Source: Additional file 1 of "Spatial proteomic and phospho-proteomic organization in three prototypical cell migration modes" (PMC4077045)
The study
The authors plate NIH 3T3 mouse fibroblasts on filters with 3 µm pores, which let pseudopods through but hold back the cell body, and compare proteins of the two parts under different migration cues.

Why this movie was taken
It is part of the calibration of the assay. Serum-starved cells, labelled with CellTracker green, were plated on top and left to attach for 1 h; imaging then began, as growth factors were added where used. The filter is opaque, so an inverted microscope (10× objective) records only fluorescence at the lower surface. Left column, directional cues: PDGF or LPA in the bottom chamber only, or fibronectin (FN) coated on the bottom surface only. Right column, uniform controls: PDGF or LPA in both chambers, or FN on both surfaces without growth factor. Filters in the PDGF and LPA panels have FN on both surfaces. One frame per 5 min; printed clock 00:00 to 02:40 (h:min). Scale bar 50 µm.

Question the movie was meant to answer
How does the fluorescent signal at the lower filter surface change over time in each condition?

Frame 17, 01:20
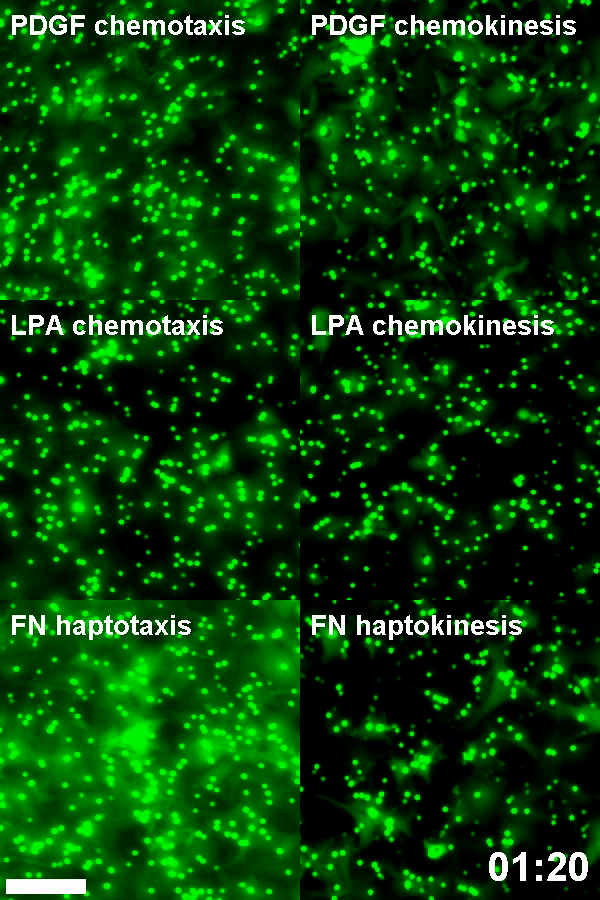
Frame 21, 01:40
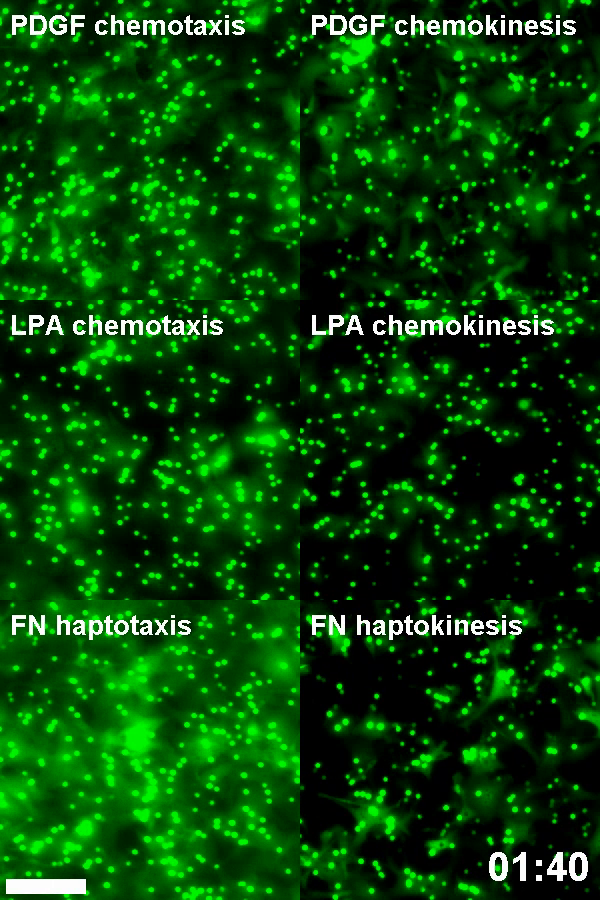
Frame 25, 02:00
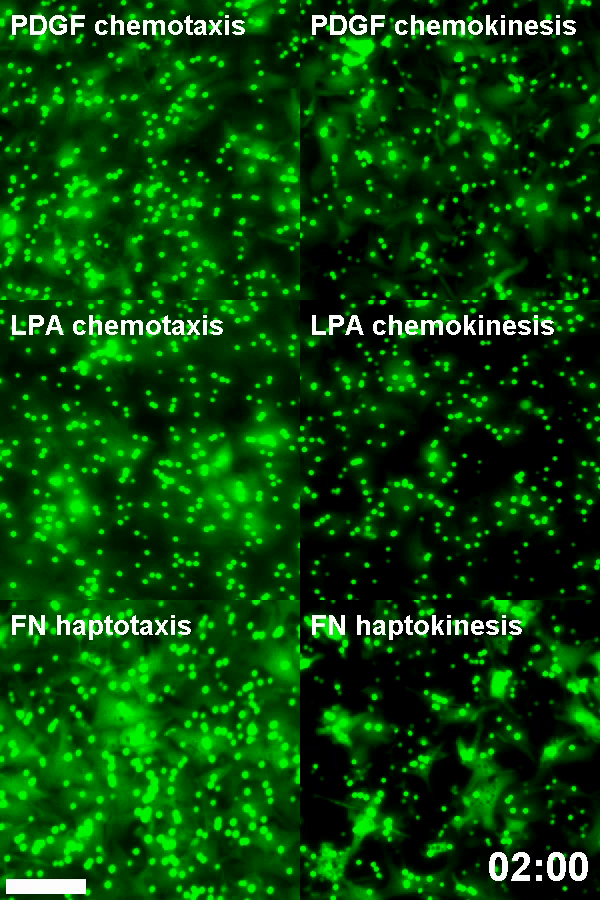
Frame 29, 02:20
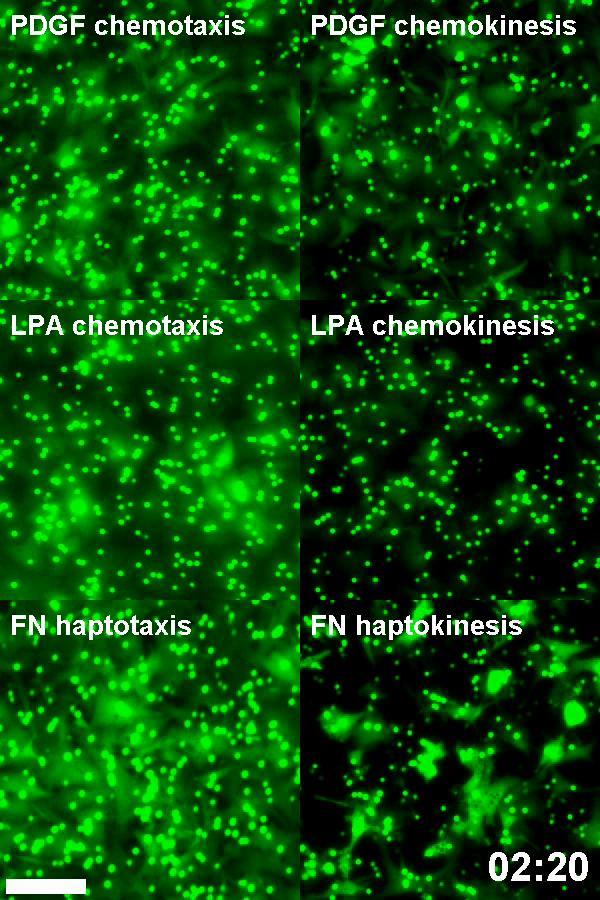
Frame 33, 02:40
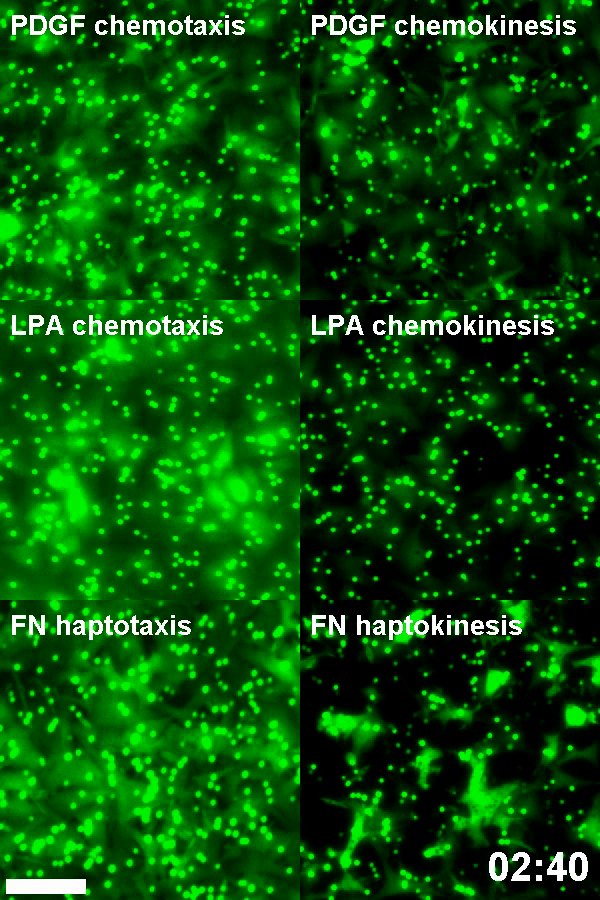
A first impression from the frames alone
A thick lobed mass appears within 5-10 min and largely empties over the next 10 min. Seen: a cluster with a small pointed sheet at 02:10-02:15 carries a thick, saturated, lobed mass by 02:20. This thins by 02:30 to a ragged remnant that persists. The onset is faster than the gradual fanning of lamellae earlier in the same field, and the outline is lobed rather than angular. Inference: this could be pressure-driven, bleb-like flow of cytoplasm through pores, possibly caused by contraction of the body above, rather than actin-driven lamella growth. If so, two protrusion modes coexist on fibronectin.

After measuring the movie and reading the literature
A pore-fed fibroblast protrusion thickens, then partly drains
On the underside of a fibronectin-coated filter, one small flat fibroblast protrusion spread, thickened over about 15 minutes, lost nearly half of the gain within the next 5 minutes and kept the rest, and the movie cannot tell whether pressure or ordinary spreading and retraction moved it.

What cannot be tested comes first. The film has one cytoplasmic dye, one frame per 5 minutes and no view of the cell above the filter. It cannot separate pressure-driven from actin-driven movement. What follows concerns one event in one field.

The event is real. A small pointed sheet fed by a cluster of pores was steady until 02:05. It gained flat area at 02:10, thickened at 02:15 and 02:20, then thinned. With pores masked, signal rose from 49 to 127 thousand display units in 15 minutes. It fell to 91 within the next 5 and then stayed level. So the brightest core largely disappears, as the first reader saw, but more than half of the added signal remains. The onset is a ramp, not a burst, and the lobes are mostly the arms of the earlier sheet: 91% of the bright core lay on sheet one frame before. Reference pores and registration exclude a focus or scaling jump.

Where the material came from is inferred. The site gained far more than its surroundings lost, which favours inflow through the pores. The surroundings did dim a little, very thin membrane may be hidden by the black clipping, and the test lacks a positive control.

The event is not exceptional for its time. Eleven thick-mass events appear in this panel, all in its second half; six touch the edge and were not scored for loss. Of the five interior ones, two lose most of their bright core, including this one, and three do not. This event's largest step ranks third of five. It is faster than anything in the first 100 minutes, so the reader's contrast with earlier gradual fanning holds.

Is it a bleb? Published blebs are spherical and retract in one to two minutes. The three-armed shape, the three-interval rise and the retained half fit that poorly. The quick partial loss fits it better than I first reported, and a short burst could hide between frames. I give contraction-driven filling about 25%, and ordinary spreading, filling and partial retraction about 55%.

The authors already report uncoordinated protrusion and retraction in haptokinesis. Their Fig. 1C shows thick masses at 2 h and 2 h 40 min but not this peak, and Fig. 1D plots only the whole field. Fig. 2 shows cells fixed too early. The supplement has nothing on this. Coexisting blebs and lamellipodia are known. What is left is the time course of one event.

Imaging every 5-10 s of membrane and F-actin below and nucleus above, with and without blebbistatin, would decide.

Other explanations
1. Contraction-driven, bleb-like filling (about 25%, raised after the pore-masked trace). FOR: signal gain with little loss around, blunter outline at frame 29, nearly half the excess lost in 5 min or less. AGAINST: blebs are described as spherical with retraction in 1-2 min; this is a three-armed structure on an earlier sheet, rising over three intervals, with over half the excess kept for 15 min after the drop. A brief burst inside one interval cannot be excluded.
2. A cell body or large piece of cytoplasm starting through and backing out (about 12%). FOR: core about 200 um2; elsewhere in the panel a thick mass becomes a compact body by frames 27-29. AGAINST: nuclei seen only on top, although in cells fixed earlier, about 2 h after plating, against about 3 h 20 min here. No nuclear marker.
3. Gathering or ruffling of the sheet without inflow (about 6%): see the ring test and its limits.
4. Display, focus, or a cell arriving from elsewhere (about 2%): stable reference pores, no incoming track seen.

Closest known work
Nearest: PMC4077045, the source (opened). Same movie and same general behaviour (protrusion/retraction in haptokinesis). Left as new: only the time course of one thickening and partial loss.
PMC4766498 (passages opened): fibroblasts on fibronectin from the same laboratory; about 80 s edge cycles, and multi-minute protrusion then retraction around drug pulses. Same kind of behaviour; flat surface, no pores, no thick mass.
PMC3989058 (passages opened): review; cells can form blebs and lamellipodia together or switch. Two coexisting modes are therefore not new in principle; not filters.
PMC4632591 (passages opened): spherical blebs, retraction 1-2 min; differs in shape and time.
PMC8942371 and PMC3914813 (not opened; search abstracts): protrusion-retraction cycles and transient lamellipodia.

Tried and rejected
Display rescaling or focus jump: rejected. 'Uniquely fast onset': rejected. Its largest 5-min step (41) is third of the five interior events (115, 74, 41, 36, 22), though above any tile in frames 1-21 (maximum 24.5). 'Other sites mostly persist' (my first report): narrowed to 3 of 5 interior events by bright core; the right-edge site keeps its compact core (60-72%) while its summed gain falls to between -2% and 23%. 'Too slow for any pressure event' (my first report): withdrawn, since nearly half the excess goes in one interval. Ring test as proof of inflow: reduced to support, no positive control. Searches for bleb-like or pressure-driven flow of fibroblasts through filter pores gave no direct match in titles and abstracts.

